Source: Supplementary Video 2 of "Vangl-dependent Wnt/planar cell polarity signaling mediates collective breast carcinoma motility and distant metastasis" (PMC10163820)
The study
The authors change the levels of Vangl proteins, membrane components of Wnt/planar cell polarity signalling, in breast cancer cells, tumour organoids and mice, and test what this does to cell migration, invasion and metastasis.

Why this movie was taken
It is one of three matching movies (control shRNA and two independent VANGL2 shRNAs). This one shows human MCF7 breast cancer cells stably expressing shVangl2-1, which depletes Vangl2, and a membrane-associated CFP/YFP FRET biosensor for RhoA. A confluent monolayer was scratched with a pipette tip, top to bottom of the field. Left panel: greyscale biosensor fluorescence (exact channel not stated). Right panel: YFP/CFP FRET ratio, where a higher ratio means more RhoA activity; colour bar 0.44 (dark blue) to 1.13 (yellow). Black is masked background, including the scratch; small bright specks were also masked. Widefield epifluorescence, 20x, one frame every 15 min, clock 15 to 720 min. Scale bar 25 µm.

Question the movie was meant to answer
When Vangl2 is depleted, how is RhoA activity distributed across the cell sheet relative to the scratch edge, and does it change over 12 h?

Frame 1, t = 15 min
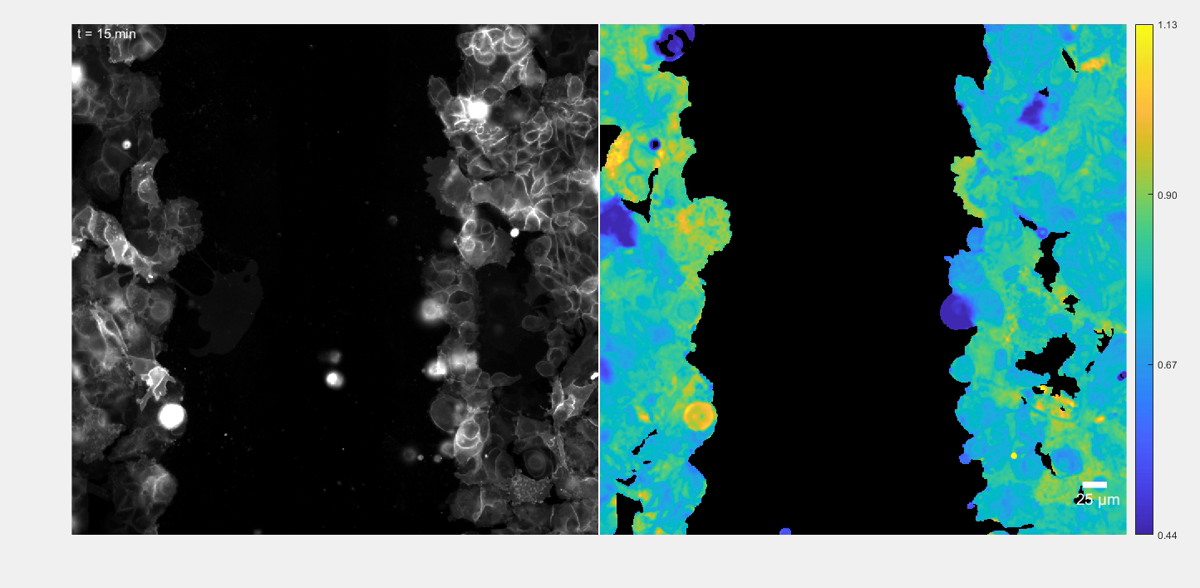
This MCF7 sheet is an epithelium held together by cell-cell adhesions, and scratching has given its cells two free edges. RhoA switches between inactive GDP-bound and active GTP-bound forms. When active, it drives actomyosin contraction through ROCK and actin assembly through formins, so where it is active helps decide whether an edge cell contracts, protrudes or pulls on its neighbours. In other systems, one branch of planar cell polarity signalling runs through DAAM to RhoA and ROCK, and VANGL2 knockdown makes migrating corneal epithelial cells less directional [PMC5099008]. Here Vangl2 is depleted, and the biosensor tests whether edge cells still acquire a RhoA pattern distinct from cells behind them.

At 15 min the sheet is freshly wounded and has not organised an advance. Both margins are ragged, with many rounded cells, and the gap is roughly 250-350 µm wide. The two margins already differ. On one, the outer 25 µm average about 0.85 against 0.78 in cells 50-100 µm back, though patchily. The other is flat or slightly lower at its edge (0.76 against 0.78). On the higher margin, at least two cells with a bright junction between them form a broad, fan-shaped front with raised activity. Very bright, round cells with extreme values probably reflect damage or out-of-focus light. A faint lamella without a visible nucleus already lies in the gap, tied to the higher margin by thin strands. It falls outside the ratio mask, so its RhoA activity is unknown.

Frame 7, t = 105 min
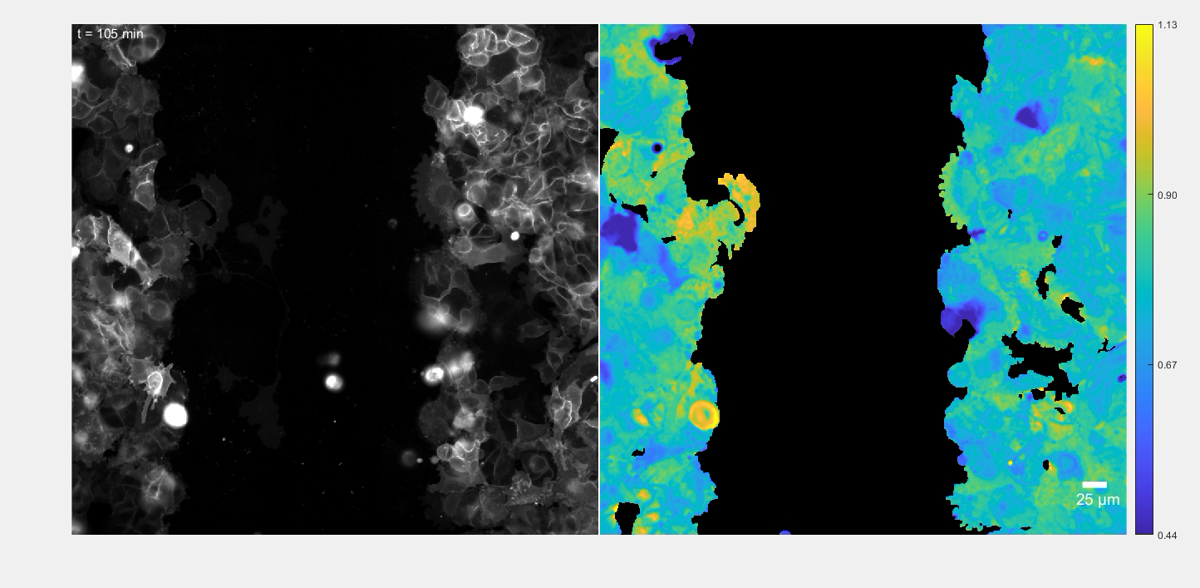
Vangl2-depleted edge cells start to spread, and the fan-shaped group begins to come apart. Its front moves roughly 30 µm into the gap, while from 45-60 min bare substrate opens between the outer fan cell and the inner cell behind it, leaving narrow arms that still join them. The outer cell is outrunning its neighbour, so their junction is probably being pulled apart. Its lamella reads high in a crescent along the front from 45-60 min. In fibroblasts, RhoA is active in a band at the leading edge but switches off during a growth-factor-driven protrusion and returns on stalling and retraction [PMC4766498], so a high ratio could mark actin assembly, tension or both. The lamella is dim, so background error could inflate it.

Across the gap, the low-RhoA margin also advances along most of its length. A scalloped edge cell spreads about 20 µm with a modestly raised rim (near 0.88), its low-RhoA neighbour about 10 µm, and cells farther along 15-25 µm. Protrusion therefore does not require a high ratio.

The unmeasured lamella thins into a crescent by 45 min and by 60 min splits into two lobes drawn apart parallel to the wound. A strand joins the lobes, and another still ties them to the sheet, suggesting competing fronts on one cell or cell fragment.

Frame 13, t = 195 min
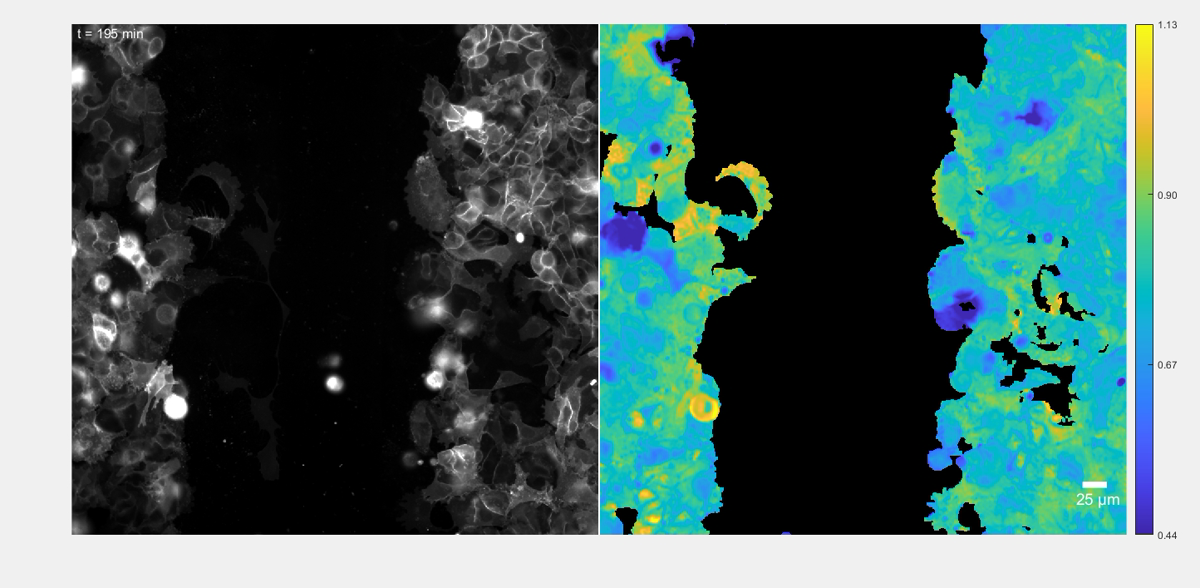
The fan-shaped group separates into individual cells. Its outer cell breaks its upper connection by about 120-135 min and gains only another 10-12 µm, becoming an arch that touches the inner cell at one narrow tip. The inner cell fills the space with its own high-RhoA lamella, then at 195 min abruptly pulls in to a bright spindle fringed with fine strands that resemble retraction fibres. Its ratio drops as it does so, while the outer cell's rim stays high. The contrast is therefore between two cells, not between the front and rear of one, and the pull-in shows no RhoA rise at 15-min sampling, although thickness changes too.

Below them, a dim edge cell gains a narrow, roughly 30 µm extension with intermediate activity, scored from 150 min. It forms as a small swelling on the strand leading to the gap lamella merges with the edge cell, so it follows an existing tether rather than probing new ground. The gap lamella's lobes narrow and stretch along the wound, probably under tension.

Across the gap, the scalloped cell and its low-RhoA neighbour each advance about 10 µm, and cells farther along 10-20 µm. Only the scalloped cell has a raised rim. The low-RhoA margin still advances broadly, while the opposite margin moves mainly where single cells extend.

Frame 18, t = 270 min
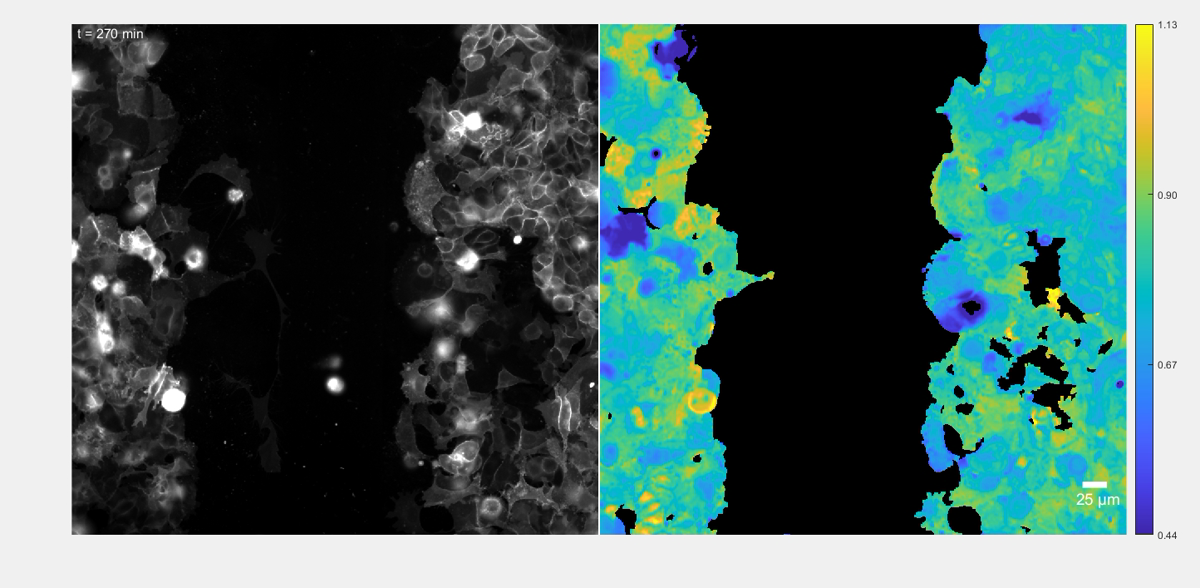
Two Vangl2-depleted edge cells let go of the substrate and round up. The inner fan cell, already a spindle, leaves the sheet and balls up by 210 min, trailing strands that resemble retraction fibres. It then travels about 35 µm to the arch of the outer fan cell, most of it in the first 15 min. Its own cortical contraction and a pull from the outer cell probably both contribute, although mitotic rounding or injury could also have rounded it. Both cells leave the ratio mask at 210 min because they are no longer joined to the sheet, so this is not RhoA loss.

Nearby, a broad, bright edge cell also collapses into a large round body by 225 min, exposing dim, flat cytoplasm with a scalloped rim. The ratio there falls from about 0.87 to 0.82, so rounding shows no visible RhoA rise, though a tall cell is partly out of focus.

The narrow extension stalls until 240 min, then lengthens about 20 µm along the strand already tying it to the gap lamella's upper lobe. That lobe shortens as its fringe of fine strands lengthens.

Farther along this margin, an upper edge group spreads 10-15 µm while its rim rises to about 0.92-0.94. Across the gap, the scalloped cell and its low-RhoA neighbour nearly stall, while cells farther along gain about 10 µm.

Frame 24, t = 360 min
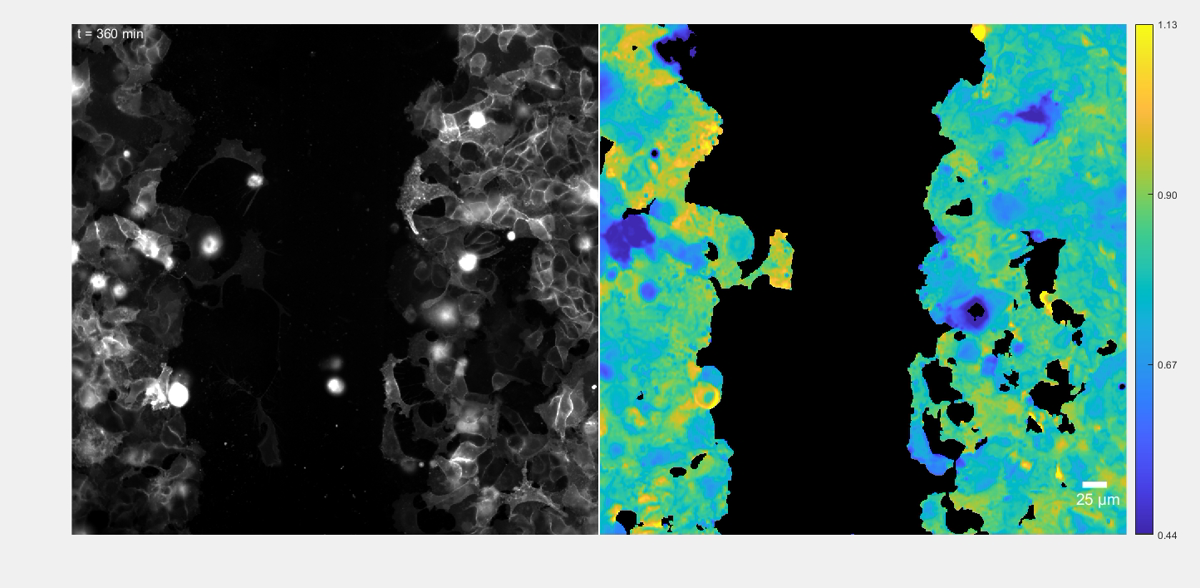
The gap lamella becomes broadly continuous with a dim edge cell it had been tied to by a strand. At 285 min the narrow extension and the upper lobe enter the ratio mask together, reading about 0.98. By 315 min cytoplasm fills the strand into one lamella, narrowly attached to the sheet. The lobe therefore did not newly meet the sheet. It was probably always a far-flung part of this edge cell, joined by a tether too thin to score, although fusion of contacts between two cells is not excluded. By 360 min most cytoplasm sits in a broad outer lamella behind a thin neck, with a ratio still above 0.9 and little net advance. The outer fan cell keeps moving and carries its attached round body about 25 µm with it.

Across the gap, the scalloped cell's front barely moves while its rear pulls in from 285 min, opening a dark space behind it. It becomes narrower and speckled, and its rim falls from about 0.88 to 0.82, so RhoA gives no obvious sign of driving this, though damage is possible. Farther along, low-RhoA edge cells advance about 15 µm with gaps widening behind them, probably because followers lag. Opposite, the high-RhoA upper group advances about 15 µm as its rim rises. Advance therefore accompanies either RhoA state, and neither margin forms an unbroken band.

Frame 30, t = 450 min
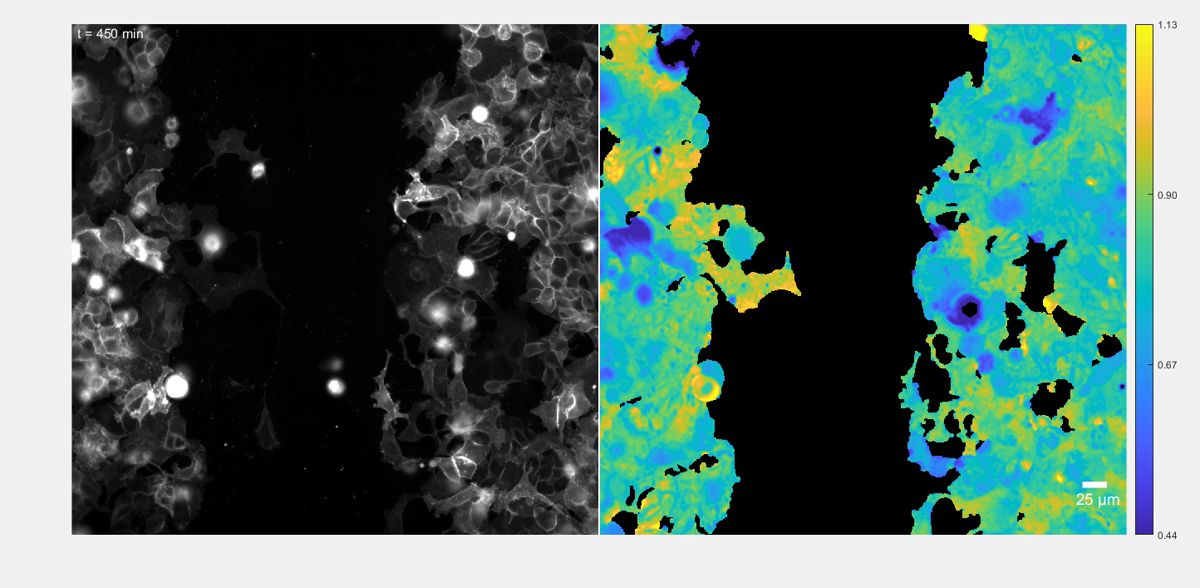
Two neighbouring Vangl2-depleted edge cells round up in turn, and their stretch of margin gives ground. In the high-RhoA group, one edge cell shrinks to a bright spindle at 375 min and a ball by 390 min. A flat cell beside it keeps a high-ratio lamella, then pulls in between 405 and 420 min, leaving fine radiating strands that resemble retraction fibres. By 435-450 min the two sit as adjacent round bodies. The first ball keeps its size and brightness as the second, equally bright one appears, so this is two cells detaching, not one dividing. The edge withdraws about 20 µm, and the rim's ratio falls from about 0.97 at 375 min to 0.85 by 420 min. High RhoA therefore precedes this retraction, compatible with tension before release, but the drop also reflects loss of the lamella. Behind them, a larger cell rounds by 390 min, possibly entering mitosis, as its ratio falls.

The gap lamella turns back toward the sheet. It curls, thins its upper arm to a short process, and broadens its neck into a high-RhoA bridge while its tip barely advances. This probably reflects contraction of one arm and spreading along the contact.

Across the gap, the scalloped cell becomes brighter and more compact, with its rim near 0.80. No unbroken RhoA band forms on either margin.

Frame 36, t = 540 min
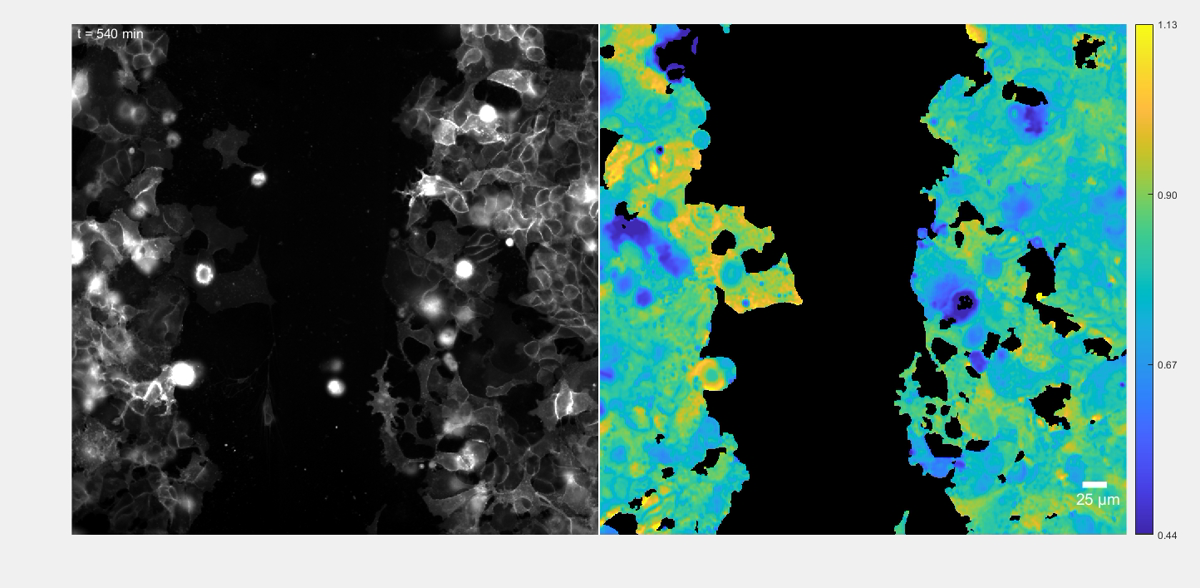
A Vangl2-depleted cell probably divides behind the edge. The large cell that rounded by 390 min stays round with a ratio near 0.79, then at 525-540 min becomes two equal bodies with a bright septum between them. That is what cytokinesis would look like, about 150 min after rounding. In dividing cells, RhoA acts at the cleavage furrow, but blur and 15-min sampling would not resolve it. The two edge cells that rounded separately beside it remain round and draw slightly apart.

The gap lamella spreads between existing points rather than advancing. Its thin arm lengthens until about 495 min, then the lamella widens with a ratio of 0.92-0.96 while its outer tip gains almost nothing, probably filling in between adhesions. The large round body beside it slides about 30 µm along the wound from 465 to 540 min, coming into sharper focus over the lamella, so it is probably loosely attached. The isolated outer fan cell becomes a small multi-pointed lamella, holding its round body by a thin stalk.

Behind the opposite margin, a hole opens from 480 min beside a star-shaped, low-RhoA cell, reaches about 1,200 µm² by 510 min and partly closes by 540 min. No RhoA rise accompanies it. The compact edge cell withdraws about 10-15 µm. Neither margin forms an unbroken RhoA band.

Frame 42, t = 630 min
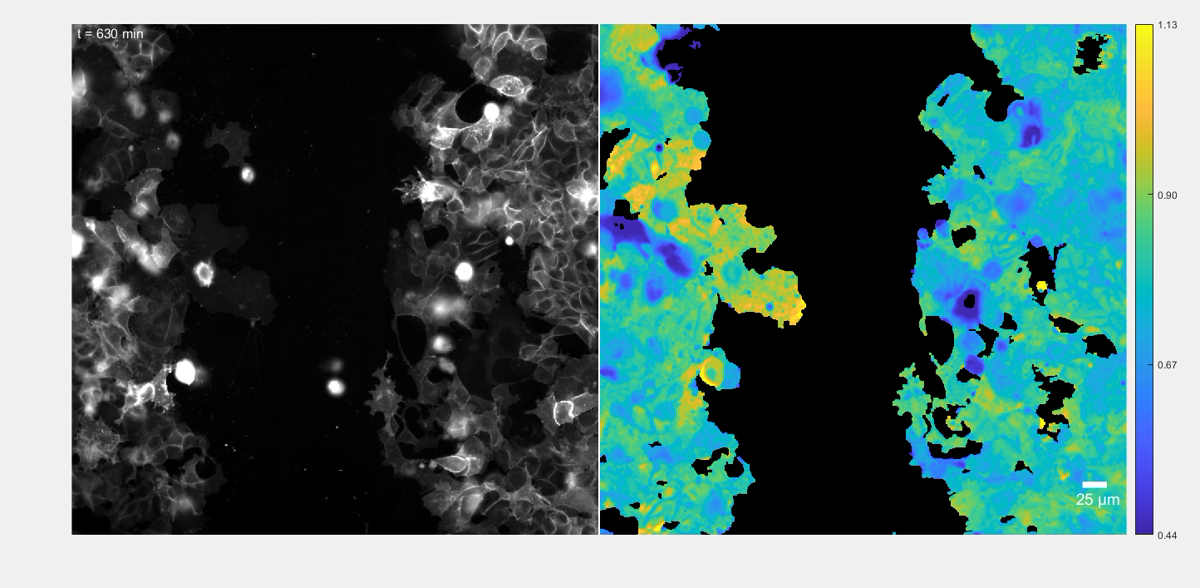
The gap lamella's long tug-of-war ends when its lower lobe gives way. Between 540 and 600 min that lobe creeps about 20 µm along the joining strand, covers about 30 µm more by 615 min, and is gone as a separate body by 630 min. It leaves faint strands resembling retraction fibres. Its adhesions probably failed under tension, letting contraction recover the membrane. The upper lamella, largely stable from 555 to 615 min after losing its upper point, then rounds up with a lobed rim and its highest ratio at the outer edge, gaining only a few micrometres. RhoA could support the pulling, the new edge or both; the lower lobe was unmeasured. That lost point weakens the earlier idea of firm anchors. The isolated outer fan cell does something similar: its thin stalk shortens at 585-600 min and reels its round body in by about 10 µm.

Behind the opposite margin, the hole near the star-shaped cell shrinks to about half its 540 min area by 600 min. It then opens to the wound as a bay, bridged by a thin strand, by 615-630 min. A second hole, beside a low-ratio rounded cell, shrinks to about 250 µm² at 570 min and widens again to about 440 µm². Cells are thus losing and remaking contacts, while the mean gap width stays at about 229 µm and neither margin forms an unbroken RhoA band.

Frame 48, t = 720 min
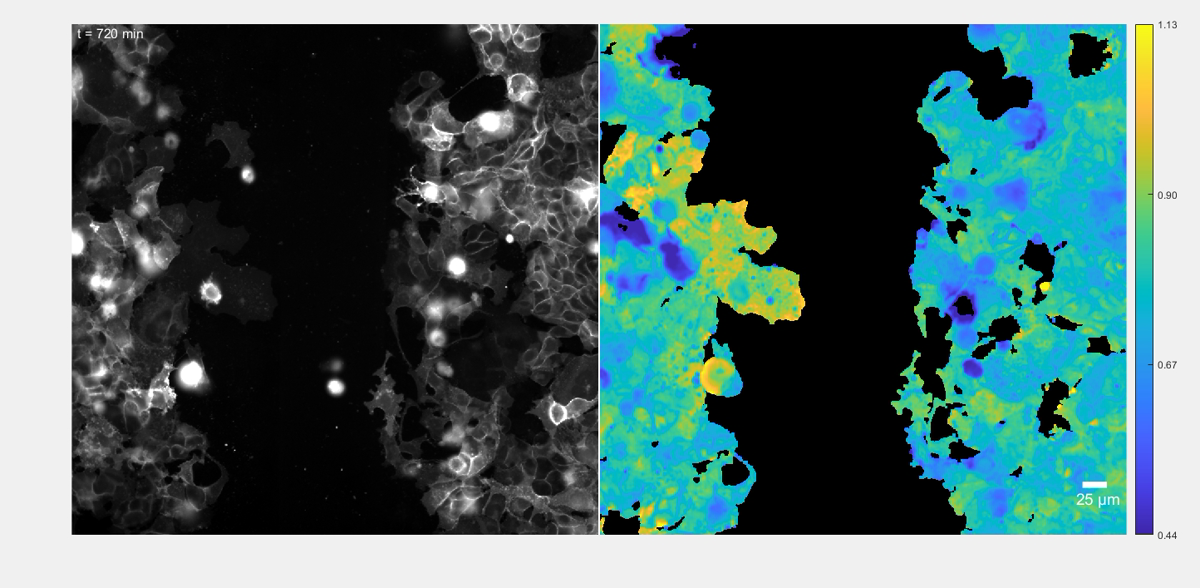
The Vangl2-depleted sheet ends the 12 h still rearranging its contacts, with little advance: the mean gap goes only from about 229 to 225 µm. The gap lamella holds its outer edge almost still at a ratio near 0.92, so a high ratio persists without protrusion. Behind the opposite margin, one hole widens to about 560 µm² at 645 min, opens briefly to the wound at 690-705 min and is still about 360 µm² at 720 min. Another farther back roughly doubles, so the sheet is not simply sealing. Near the end of that margin, the bay beside a low-RhoA cell widens under its bridging strand, without a strong RhoA rise.

The two edge cells that rounded earlier are still round, and so are both products of the probable division, so cells that lose their spread shape near this edge are slow to recover it. One bright, round cell on the margin below the gap lamella looks larger from 690 min. Its ratio, about 0.97, only returns to its starting value, so focus explains this better than new RhoA activation.

The wound stays open. The margin bearing the gap lamella is still higher at its edge than 50-100 µm back (about 0.87 against 0.78), in patches rather than an unbroken band, while the opposite margin is not. Attributing this to Vangl2 loss requires comparison with control cells.

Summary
Scratching frees two edges of a Vangl2-depleted MCF7 sheet. Edge cells protrude into the wound, while adhesion and contraction decide whether they move, detach or pull on neighbours; RhoA can promote actomyosin contraction and actin assembly. One margin starts with higher RhoA activity at its edge, the other does not. In the first 3 h the low-RhoA margin advances about 20-45 µm along most of its length, while the high-RhoA margin moves mainly as single cells.

A fan-shaped group pulls apart: the outer cell becomes an isolated arch, and the inner cell rounds up by 210 min. Other edge cells round up at 210-225 min and at 390-420 min, the latter with edge withdrawal. A cell behind them probably divides at 525-540 min. A lamella in the gap, tied to the sheet by strands from the start, becomes broad enough to score from 285 min and loses its lower lobe by 630 min. Holes open behind the opposite margin from about 285 min; some shrink, others grow.

By 720 min the mean gap has narrowed from about 286 to 225 µm. It is now about 120 µm wide at the gap lamella but still over 300 µm at one end.

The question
In this field RhoA activity is patchy, with no unbroken high band along either edge, but the two margins differ. On one, the outermost cells average about 0.85 against 0.78 at 50-100 µm back at 15 min, and 0.87 against 0.78 at 720 min. This difference remains in most comparisons of equally bright regions, so dimness alone does not explain it. The other margin is flat or slightly lower at its edge throughout.

Locally the pattern changes: an upper edge group's rim rises to about 0.97 at 375 min and falls to 0.85 by 420 min as cells round up, and the gap lamella stays near 0.92 to the end. The whole sheet drifts up by about 4% to 450 min and back by 720 min, for unknown reasons.

In the matching control movie both margins are higher at the edge (about 0.94-0.95 against 0.89-0.91 at 720 min), the overall ratio is higher, and the mean gap narrows from 286 to 182 µm. In the second-shRNA movie one edge is at first no higher than the cells behind and the other is lower; modest edge gradients appear later, and the gap narrows from 285 to 216 µm. This fits weaker, less consistent edge RhoA and slower closure after Vangl2 depletion. With one field each, and ratios that may not be comparable between movies, it is suggestive only.

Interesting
First, high RhoA and advance separate. The low-RhoA margin leads early, and the gap lamella keeps a high ratio while its outer edge stalls (630-720 min). RhoA may support tension or adhesion there. In fibroblasts RhoA switches off during growth-factor-driven protrusion and returns on stalling [PMC4766498]. Confidence is moderate; test with a RhoA-binding-dead biosensor and local ROCK or formin inhibition.

Second, edge cells repeatedly collapse and stay round: the inner fan cell, its neighbour and the later pair. The second cell of that pair had a high-ratio lamella until just before it pulled in. Weak adhesion, excess contraction or injury could explain this. The sequence is clear, the cause is not; test with focal-adhesion and death markers, ROCK inhibition and Vangl2 re-expression.

Third, holes open behind the low-RhoA margin without an evident RhoA rise. Leading cells may outrun followers, or junctions may fail. Holes also form in the control, so they are not specific to Vangl2 loss; test with E-cadherin imaging and traction measurements over many fields.

